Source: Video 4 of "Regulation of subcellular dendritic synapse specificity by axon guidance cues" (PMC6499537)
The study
The authors ask how the dbd sensory neuron chooses one of two dendritic arbors of the A08a interneuron in the larval ventral nerve cord. They use light and electron microscopy, misexpressed guidance receptors, and optogenetic activation of dbd with calcium imaging of A08a.

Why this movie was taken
It is the untreated recording for a test of tetrodotoxin (TTX), a sodium channel blocker. It shows an isolated third-instar CNS (about 72 h after hatching), lacZ control genotype, without TTX and without all-trans retinal, the cofactor Chrimson needs. A08a expresses the calcium sensor GCaMP6m (grey, brighter when calcium rises); dbd carries Chrimson. Single-panel confocal view of A08a axon terminals in several body segments, anterior to the left. The caption gives 2 frames/s, recorded over 5 min, shown at 2x speed; the file holds only about 120 distinct frames, so it may cover less. No clock or scale bar is visible in the frames supplied.

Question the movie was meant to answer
What does calcium in the A08a terminals do over time without TTX, and how do the segments compare?

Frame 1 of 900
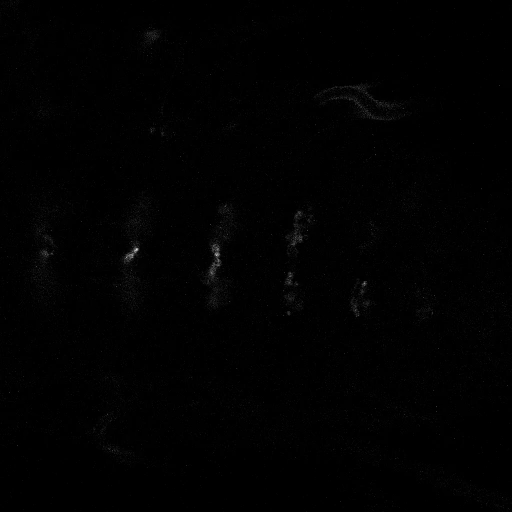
Each body segment of the ventral nerve cord houses A08a interneurons, which collect synaptic input on two separate dendritic arbors and pass it to their axon terminals. In the intact larva, dbd, a stretch-sensitive proprioceptor in the body wall, drives A08a by way of one of those arbors, the medial one (PMC9728994). Here the CNS is isolated, so dbd axons have lost their normal sensory drive, and without retinal Chrimson should be essentially unable to activate them. Any calcium rise in A08a therefore most likely reflects activity generated within the cord. From other work, isolated cords produce fictive motor waves, and the neurons labelled by the same driver fire in forward waves and are probably glutamatergic inhibitory premotor cells, each ending on both sides of the midline (PMC4559423). Sodium spikes probably carry such activity, so this untreated recording is the baseline for asking what TTX removes.

At the start, the A08a terminals appear as a segmentally repeated series along the cord, with beaded swellings in the middle segments that are probably presynaptic varicosities. GCaMP6m is brightest in small parts of the second and third visible segments from the anterior end, weaker in the next two, dim in the first and barely detectable in the most posterior. One frame cannot tell resting calcium from activity caught in passing, since sensor expression and focal depth could also produce these differences between segments.

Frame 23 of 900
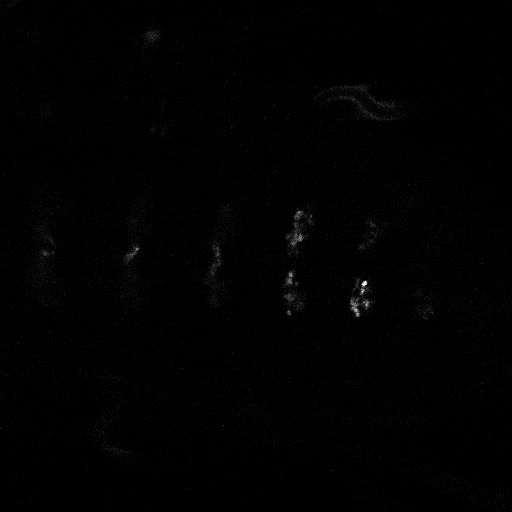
Calcium is entering the A08a terminals of posterior segments while it clears from those further forward, so the cord is generating activity that differs from segment to segment. GCaMP6m rises most in the fifth visible segment, about fourfold in under two seconds if playback timing holds, in the bright varicosities on one side and nearly in proportion in the weaker set across the midline. The faint sixth, already partly lit at the start, brightens modestly. The fourth follows the fifth and roughly doubles on both sides. Meanwhile the third loses about half its signal, the second empties after it, and the first only begins to dim. Because neighbouring segments change in opposite directions while their varicosities stay in place and in focus, bleaching or focal drift is an unlikely cause.

The likely source is spikes opening voltage-gated calcium channels in the terminals, with pumps and buffering lowering calcium where firing has eased. The fifth-then-fourth order, with the sixth apparently ahead, would fit the start of a forward-travelling fictive wave, though so few segments cannot establish one. The third-then-second order of emptying suggests that the signal seen there at the start was the end of an earlier round of activity.

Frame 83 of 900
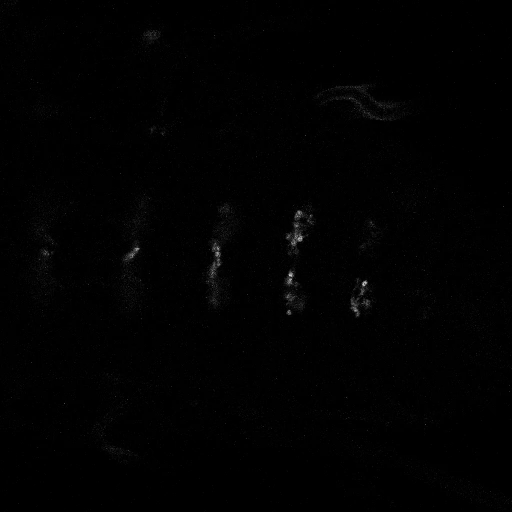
The activity has swept forward along the whole visible cord: A08a terminals of the third, then the second, then the first visible segment stop emptying and begin to refill, roughly half a second apart if playback timing holds. The third nearly doubles within about a second along its central varicosities, with its diffuse lateral terminals rising in step, and then climbs slowly. The second and first recover more modestly. The fourth brightens slightly, then stays high on both sides. In the fifth, GCaMP6m passes its peak and falls by about 40% on both sides, and the faint sixth-segment signal fades away.

Recruitment in the order fifth, fourth, third, second, first strengthens the case for a forward-travelling fictive wave. Probably premotor circuits recruit A08a segment by segment, since dbd has no obvious way to supply that sequence here. The front crosses these segments in about two seconds, yet recruited segments stay lit for several seconds afterwards. That is longer than GCaMP6m usually needs to decay once firing stops, so the terminals probably keep receiving calcium and the overlap between segments is largely real rather than sensor lag.

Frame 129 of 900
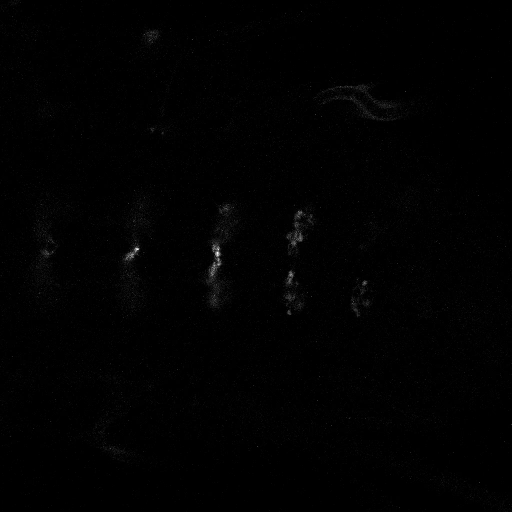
The first wave is ending from behind while A08a terminals further forward reach their fullest. The fifth visible segment loses most of its remaining calcium within about two seconds, if playback timing holds, and its weaker side across the midline falls in proportion, so the two sides differ in brightness rather than in timing. The fourth holds its plateau, then loses about a third on both sides together. As the fifth empties, GCaMP6m climbs by about a third in the third segment, somewhat less in the second and modestly in the first.

The joint left-right fall need not mean shared input to two cells: from other work, single neurons of the type labelled by this driver end on both sides of the midline (PMC4559423), so matched timing may partly be one axon seen twice.

Calcium now falls fifth then fourth, the order in which it rose, as expected if each segment fires for a limited time before activity is shut down from behind. Delayed inhibition or waning premotor drive could do this; GCaMP6m cannot distinguish them. The anterior climb may reflect excitation still moving forward, or release from posterior inhibition.

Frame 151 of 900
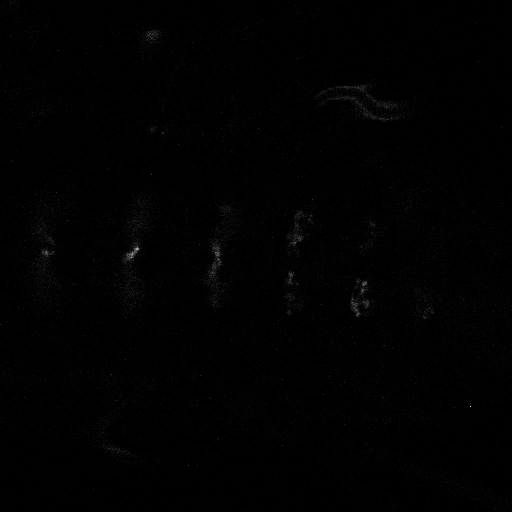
A second round of activity is starting in the posterior cord before the first has left the anterior segments. A08a terminals in the sixth visible segment, almost dark before, regain faint calcium on one side, and roughly a second later, if playback timing holds, the fifth stops dimming and begins to rise, its weaker terminals just reappearing. The sixth's lead is consistent with a new forward wave entering from behind.

Meanwhile the end of the first wave moves forward too: calcium clears from the fourth and then from the third, which loses more than half its signal, while the second stays high and a small spot in the first brightens modestly before levelling off. The return in the fifth shows that its A08a neurons can be recruited again after a pause, and argues against bleaching as the cause of the earlier fall. Rhythm-generating circuits in the cord probably restart the sequence without sensory feedback, although one repeat does not yet establish a regular rhythm.

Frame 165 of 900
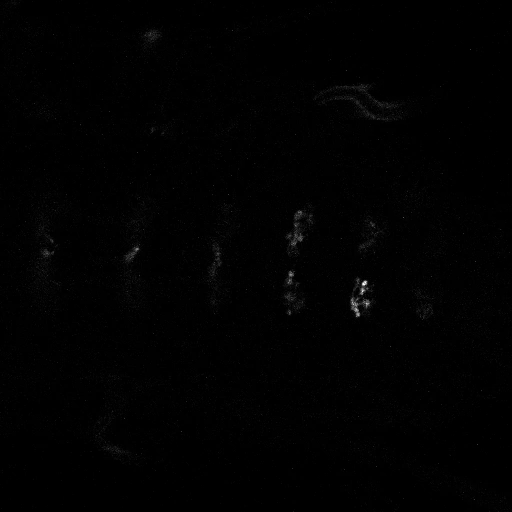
The second wave has now recruited the fourth visible segment, so the cord is repeating its posterior-to-anterior sequence. GCaMP6m keeps climbing in the fifth, more than doubling in its bright varicosities and in the dimmer set across the midline alike. The fourth lags behind, then rises on both sides, as expected if the same axons end left and right. The first wave is ending: calcium clears further from the third and steeply from the second, while the first segment only starts to dim and the sixth holds its faint signal.

This pattern closely resembles the early one, with posterior terminals filling as anterior ones empty, which supports the idea that the recording opened on the tail of an earlier wave. If playback timing holds, the repeat came after roughly ten seconds. That is in the range reported for bouts of forward fictive waves in isolated cords, about eight seconds, where waves run some tenfold slower than crawling (PMC4637366). The slowing is probably due to missing proprioceptive feedback, which normally speeds the handover between segments.

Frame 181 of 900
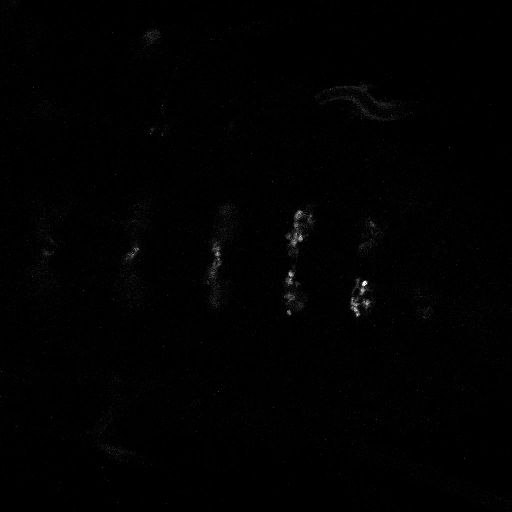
The second wave has reached the third visible segment, where A08a terminals begin refilling with calcium only shortly after the first wave left them. GCaMP6m more than doubles along the central varicosities within about a second, if playback timing holds, and the diffuse terminals on both sides rise with them. The fourth brightens further on both sides, by more than half, while the fifth reaches its peak and its bright terminals begin to dim slightly. The sixth fades a little.

Just ahead of the front, calcium is still clearing: the second segment reaches its lowest level and has just begun to refill, and the first is at its lowest. A brief low therefore travels forward immediately before each segment's recruitment. The fifth, fourth, third order has now occurred twice, making a chance sequence of independent bursts unlikely, and A08a neurons recover quickly enough to join successive waves. Because A08a is recruited here without normal dbd drive, it may combine rhythmic input from the cord with proprioceptive input in the intact larva, though this recording cannot test that.

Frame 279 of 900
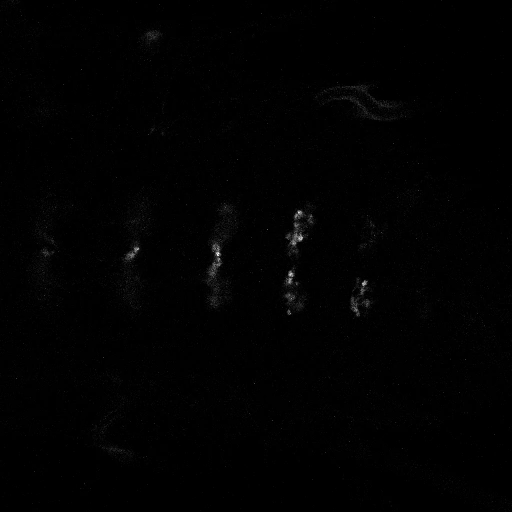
The second wave's front has reached the first visible segment, and the cord then settles into a plateau with several segments active together. A08a terminals in the second and then the first, which had just emptied, refill within about a second if playback timing holds, so the front crossed from fifth to first in about two seconds. The fifth drops by about a third soon after its peak, then stays on a shelf, its weaker side keeping about half its peak, and the faint sixth fades out. The fourth holds a high plateau on both sides. The third stays level for about four seconds and then climbs along its central varicosities, the second climbing with it and the first only slightly.

These shelves last far longer than GCaMP6m usually needs to decay after firing stops, so they probably reflect continuing spikes and calcium entry. Recruitment is thus a rapid event that travels, whereas activity afterwards is held in many segments at once. Excitation passed forward could do the first, and sustained local premotor drive the second.

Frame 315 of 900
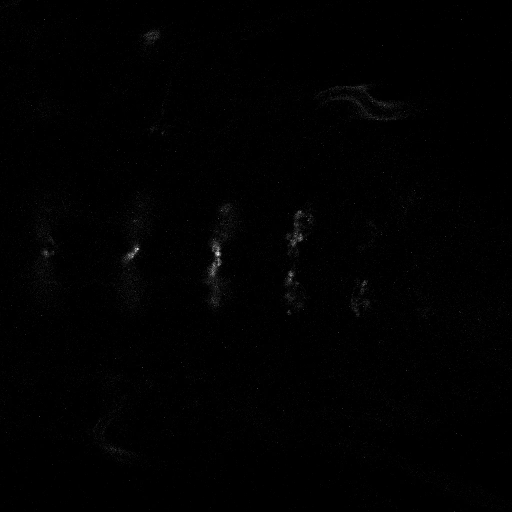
The second wave is beginning to shut down from behind, repeating the end of the first. A08a terminals in the fifth visible segment leave their shelf and lose more than half their calcium over about two seconds, if playback timing holds, on both sides in proportion. The fourth holds its plateau at first, then loses about half within about a second, again on both sides together. As the fifth empties, the third, second and first brighten to their highest levels of this wave, and by the end the third is just starting to dim. The sixth remains dark, so no third wave is visible yet.

Both falls are close to the speed at which GCaMP6m signals typically decay, so firing in the fifth and then the fourth probably drops sharply after a sustained burst rather than fading slowly. Inhibition arriving from elsewhere in the cord or a sudden loss of excitatory drive would fit such an end better than gradual fatigue, though calcium alone cannot identify the cause. The matched left and right falls say less, since one A08a axon may supply both sides.

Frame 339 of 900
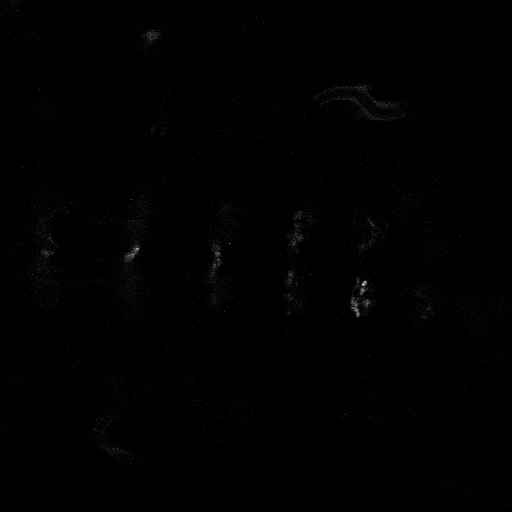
The cord is starting a third round of activity from its posterior end while the second is still leaving the front. A08a terminals in the sixth visible segment regain faint calcium about a second before those in the fifth, if playback timing holds. The fifth then nearly triples within about a second, and its weaker terminals across the midline reappear in step. Ahead of them, the fourth finishes losing calcium on both sides. The third falls steadily to well under half, the second dims only late and slightly, and the first stays faintly lit.

This third start comes about twelve seconds after the second, against about ten between the first two, so the rhythm recurs but is not strictly regular. Both times the sixth reappeared as the third was about halfway through its fall, roughly a second after the fourth. The forward-moving shutdown and the posterior restart are therefore tightly timed to each other. Posterior circuits may be released from inhibition once mid-cord activity ends, or one upstream signal may reset the whole cord.

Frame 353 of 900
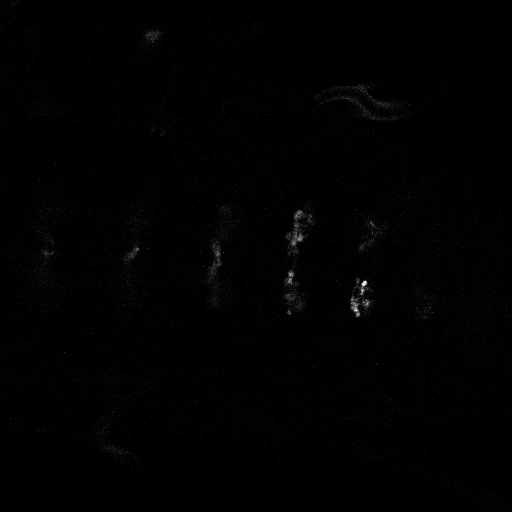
The third wave has advanced through the fourth visible segment into the third. A08a terminals in the fifth keep filling steeply, by about half as much again, before levelling off near their peak. The fourth, at its lowest a moment before, more than doubles over about a second, if playback timing holds, on both sides of the midline together. The third first reaches its lowest level and then rises by about half along its central varicosities, with the diffuse lateral terminals rising too, so its recruitment is clear. The sixth keeps its faint signal.

Farther forward, the second segment loses nearly half its calcium and the first a smaller share as the second wave ends, so emptying still runs just ahead of recruitment.

The fourth follows the fifth by a little over half a second, as in the second wave, despite the longer wait before this one. The cord may therefore set when a wave starts separately from how fast it passes between segments.

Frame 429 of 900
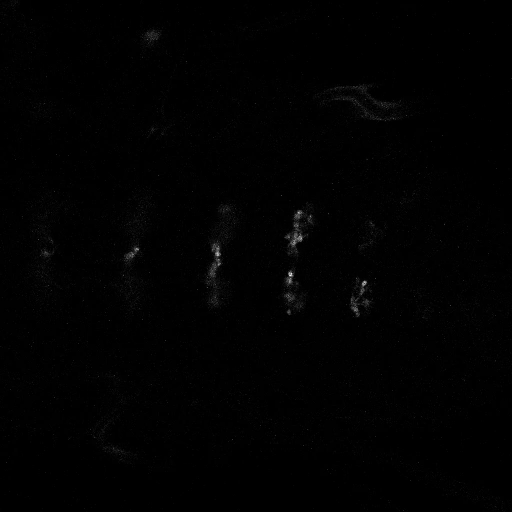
The third wave has crossed the remaining segments and settled into its plateau. A08a terminals in the second visible segment refill by about 40% soon after the third, and the first reaches its lowest level and then partly recovers, all within about two seconds if playback timing holds. The third reaches a first level along its central varicosities and then climbs slowly, its diffuse lateral terminals following. The fourth holds a plateau on both sides. The fifth falls by roughly a third soon after its peak and then eases more slowly, ending near half its peak on both sides, and the faint sixth fades out.

Over these five seconds the cord repeats the second wave closely: a quick forward recruitment, then sustained activity. The fourth is again probably held up by continuing spikes and calcium entry. The fifth's early peak and lower shelf beside the fourth's flat plateau have also recurred, so burst shape may partly reflect each segment's own circuit, such as a strong initial drive at the wave's origin that then adapts. GCaMP6m cannot separate that from local inhibition.

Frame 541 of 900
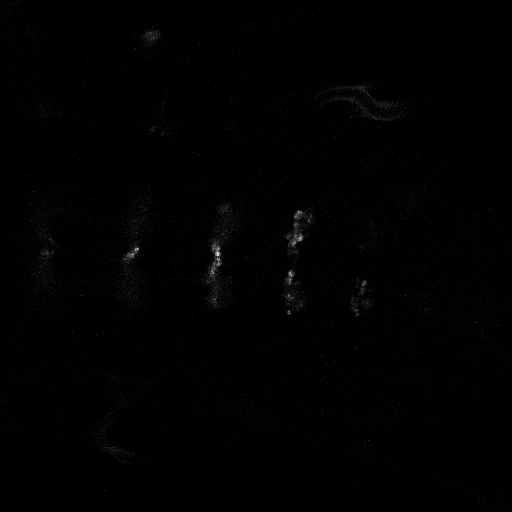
The third wave is held in place with every visible segment except the sixth steadily active, and then begins to end from behind. For about five or six seconds, if playback timing holds, GCaMP6m stays nearly level in A08a terminals from the fifth to the first visible segment. Such a long plateau probably needs continuing calcium entry, with local drive sustained and nothing yet ending the bursts. Late in the interval the fifth gives way, losing about half its calcium over roughly a second on both sides. As it does, the third brightens by about a quarter along its central varicosities, the second brightens by about as much, and the first slightly. At the very end the fourth starts to dim on both sides. The sixth stays dark, so no fourth wave is visible.

The plateau has now outlasted those of the first two waves, so how long segments stay active clearly varies from wave to wave, although the way they shut down does not. The fifth's fall coincides with the rise in the third and second. Forward segments may help end posterior activity, or the posterior shutdown may release them from inhibition; a common upstream signal could also do both.

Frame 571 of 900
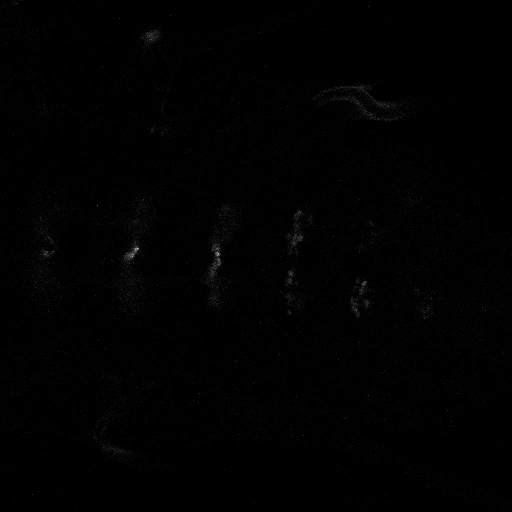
The posterior cord is starting a fourth round of activity while the third wave is still leaving the middle segments. A08a terminals in the sixth visible segment regain faint calcium on one side. The fifth keeps dimming at first and only begins to turn upward at the end on its bright side, with at most a trace across the midline. The fourth loses calcium steadily on both sides, ending at less than half. The third holds briefly, then falls by nearly half in the last second if playback timing holds, while the second stays lit and the first changes little.

This start comes about sixteen seconds after the third, so successive waits have lengthened from about ten and twelve. The rhythm generator may be slowing, though three intervals cannot establish a trend.

Despite the longer wait, the sixth again reappears as the third falls, about a second after the fourth's main fall. What stretched was the plateau, not the shutdown and restart. The restart is probably tied to the end of mid-cord activity, through lifted inhibition or a shared reset, rather than to a fixed posterior clock.

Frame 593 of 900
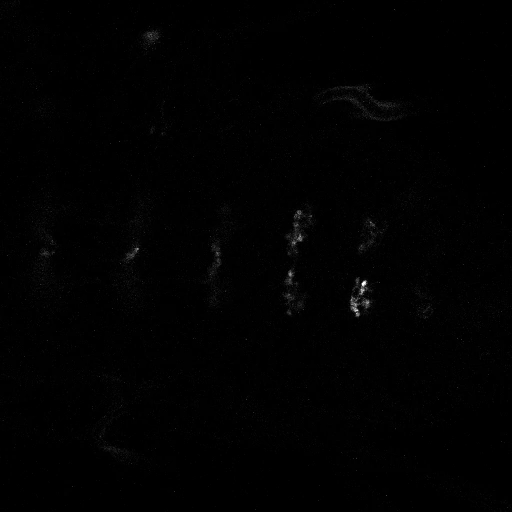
The fourth wave has taken hold and reached the fourth visible segment, while the third wave drains from the front. A08a terminals in the fifth fill steeply, nearly fourfold, and those across its midline, only a trace before, rise in proportion. The fourth dips to its lowest level, then more than doubles on both sides together. Meanwhile calcium clears from the third, most completely in its lateral terminals, and then from the second; the first changes little, and the sixth remains faint. At the very end the third has stopped falling.

If playback timing holds, the fourth follows the fifth by a little over half a second, much as in the previous waves, despite the longest wait yet. This supports separate control of when a wave starts and how quickly its first handover occurs. The wait before each wave mostly reflects how long mid-cord activity was held, whereas the handover probably reflects short intersegmental premotor connections, though A08a calcium reveals neither directly.

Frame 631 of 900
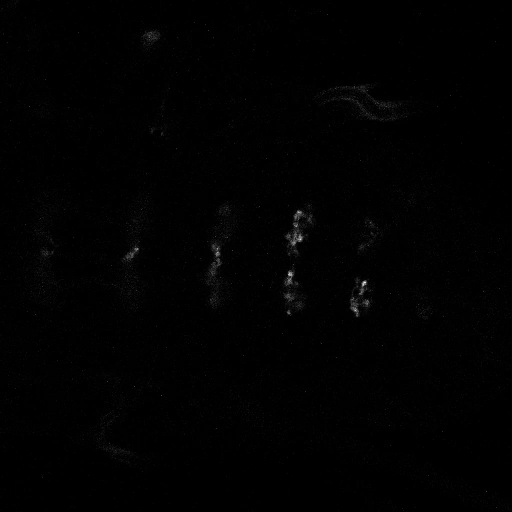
The fourth wave has swept through the third and second visible segments and is reaching the first, completing a fourth forward pass. A08a terminals in the third had just emptied, but refill along the central varicosities and more faintly in the lateral terminals on both sides, then level off. The second reaches its lowest level and recovers by about 30%, roughly half a second after the third if playback timing holds, and the first dips and begins a small recovery. The fourth brightens a little more and then levels off, as calcium entry comes into balance with removal.

The fifth is already past its peak: its bright varicosities dim steadily by about a third, its weaker side in step, with the sixth also sinking toward background. All this takes about two and a half seconds. The fifth's decline begins while calcium in the third is still only modest, so strong activity in the third is probably not needed for this first drop. Adaptation within the fifth's own circuit, or inhibition linked to the fourth, would fit better, though calcium alone cannot separate them.

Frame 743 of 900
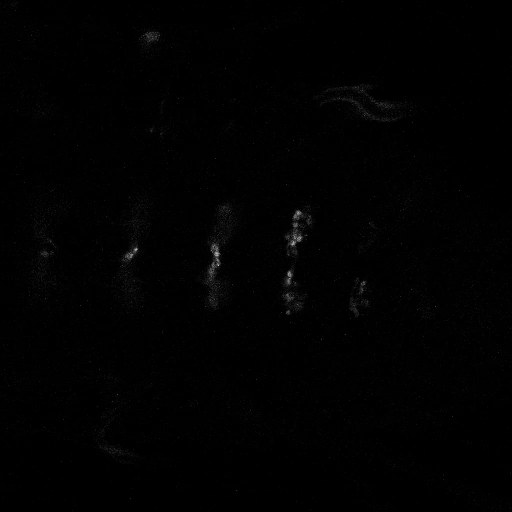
The fourth wave passes through its plateau and the fifth visible segment is then switched off while the fourth stays active. The fifth's A08a terminals decline slowly for about three and a half seconds, if playback timing holds, then lose nearly half of what remains in about a second and a half, on both sides, and stay near their lowest level with no restart. The fourth holds its plateau on both sides throughout, so calcium entry there probably continues. The third stays level, then climbs by more than half along its central varicosities and in its diffuse lateral terminals, and settles. The second rises by about 40% and the first slightly, in step with it. The faint sixth fades out.

The fifth's quick drop coincides with the third's climb, as in the third wave, so the two may be linked, though which drives the other is not visible. Here the fourth outlasts the fifth's shutdown by more than two seconds, so silence in the fifth is not enough by itself to end activity in the fourth.

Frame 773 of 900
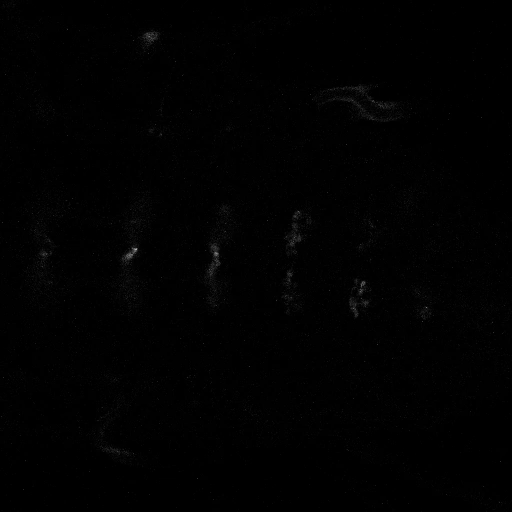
The posterior cord is starting a fifth round of activity as the fourth wave drains from the middle segments. A08a terminals in the fourth visible segment lose about two thirds of their calcium on both sides of the midline together, slowly at first and then faster. The third follows within about a second, if playback timing holds, and ends at about half. Faint GCaMP6m signal returns in the sixth during these falls, and the fifth, which had been near its lowest, begins to rise on its bright side with a faint return across the midline. The second stays strong and the first stays lit, so the old wave is still leaving forward.

This wait is about thirteen seconds, shorter than the last, so the apparent slowing has not continued. The sixth again reappears as the third is about half emptied, shortly after the fourth. That recurrence fits release of posterior circuits from mid-cord inhibition, or a reset that sweeps forward while the next wave is prepared behind it. It fits less well with a posterior rhythm generator running on its own.

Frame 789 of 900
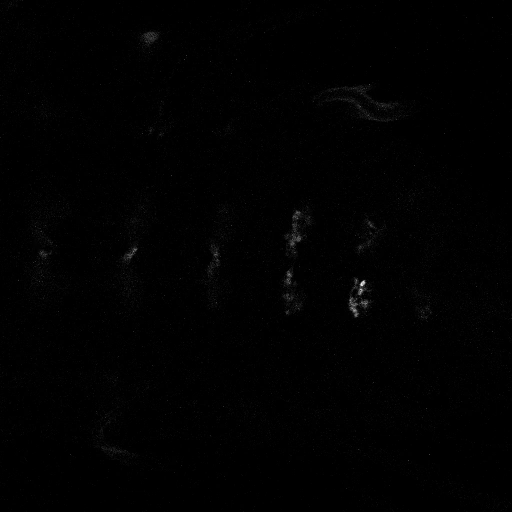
The fifth wave is now established in the fifth and fourth visible segments, so A08a neurons follow the same opening sequence again. A08a terminals in the fifth load calcium steeply, and GCaMP6m rises in proportion in the weaker set across the midline, so the two sides share timing despite unequal signal. The fourth first holds its low level, then about doubles on both sides together, a little over half a second behind the fifth if playback timing holds. Its faint signal before refilling matches the low reached before earlier waves, so calcium there may already have returned to rest. The sixth stays faint.

Meanwhile the third finishes emptying and the second, which had stayed strong, loses about a third, while the first stays lit. The second therefore empties after the third, so the shutdown of the old wave is itself travelling forward, a second or two ahead of the new recruitment. Inhibition moving along the cord in front of the wave could produce this, although anterior bursts running their natural course would look similar.

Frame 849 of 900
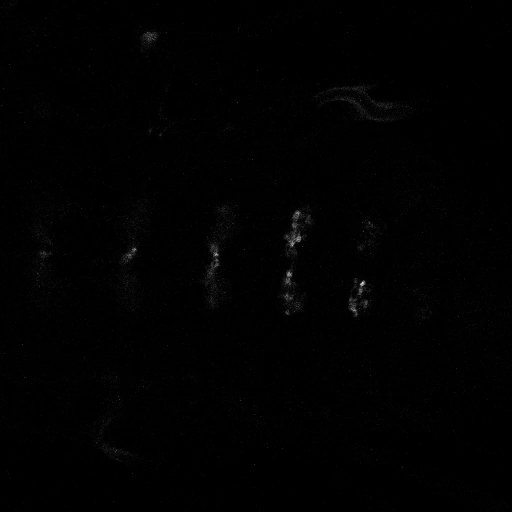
The fifth wave has swept forward through the third, second and first visible segments, so A08a neurons have now been recruited in posterior-to-anterior order five times. GCaMP6m jumps in the third by more than half within about half a second, if playback timing holds, in the central varicosities and the diffuse lateral terminals together, then creeps upward. The second reaches its lowest level, then recovers by more than a third about half a second later, and the first dips and regains part of its signal after that. The fourth brightens further at first and then holds level on both sides, so calcium entry again roughly matches removal.

The fifth peaks, then declines by about 40%; its weaker side falls in step and the sixth sinks toward background. The decline begins just as the third is filling, but the third is still well below the levels it reached late in earlier waves, so adaptation in the fifth is as good an explanation as inhibition from ahead.

The second recovers while the fifth still holds much of its calcium, so posterior activity does not simply suppress anterior activity. Any inhibition ahead of the wave must be brief.

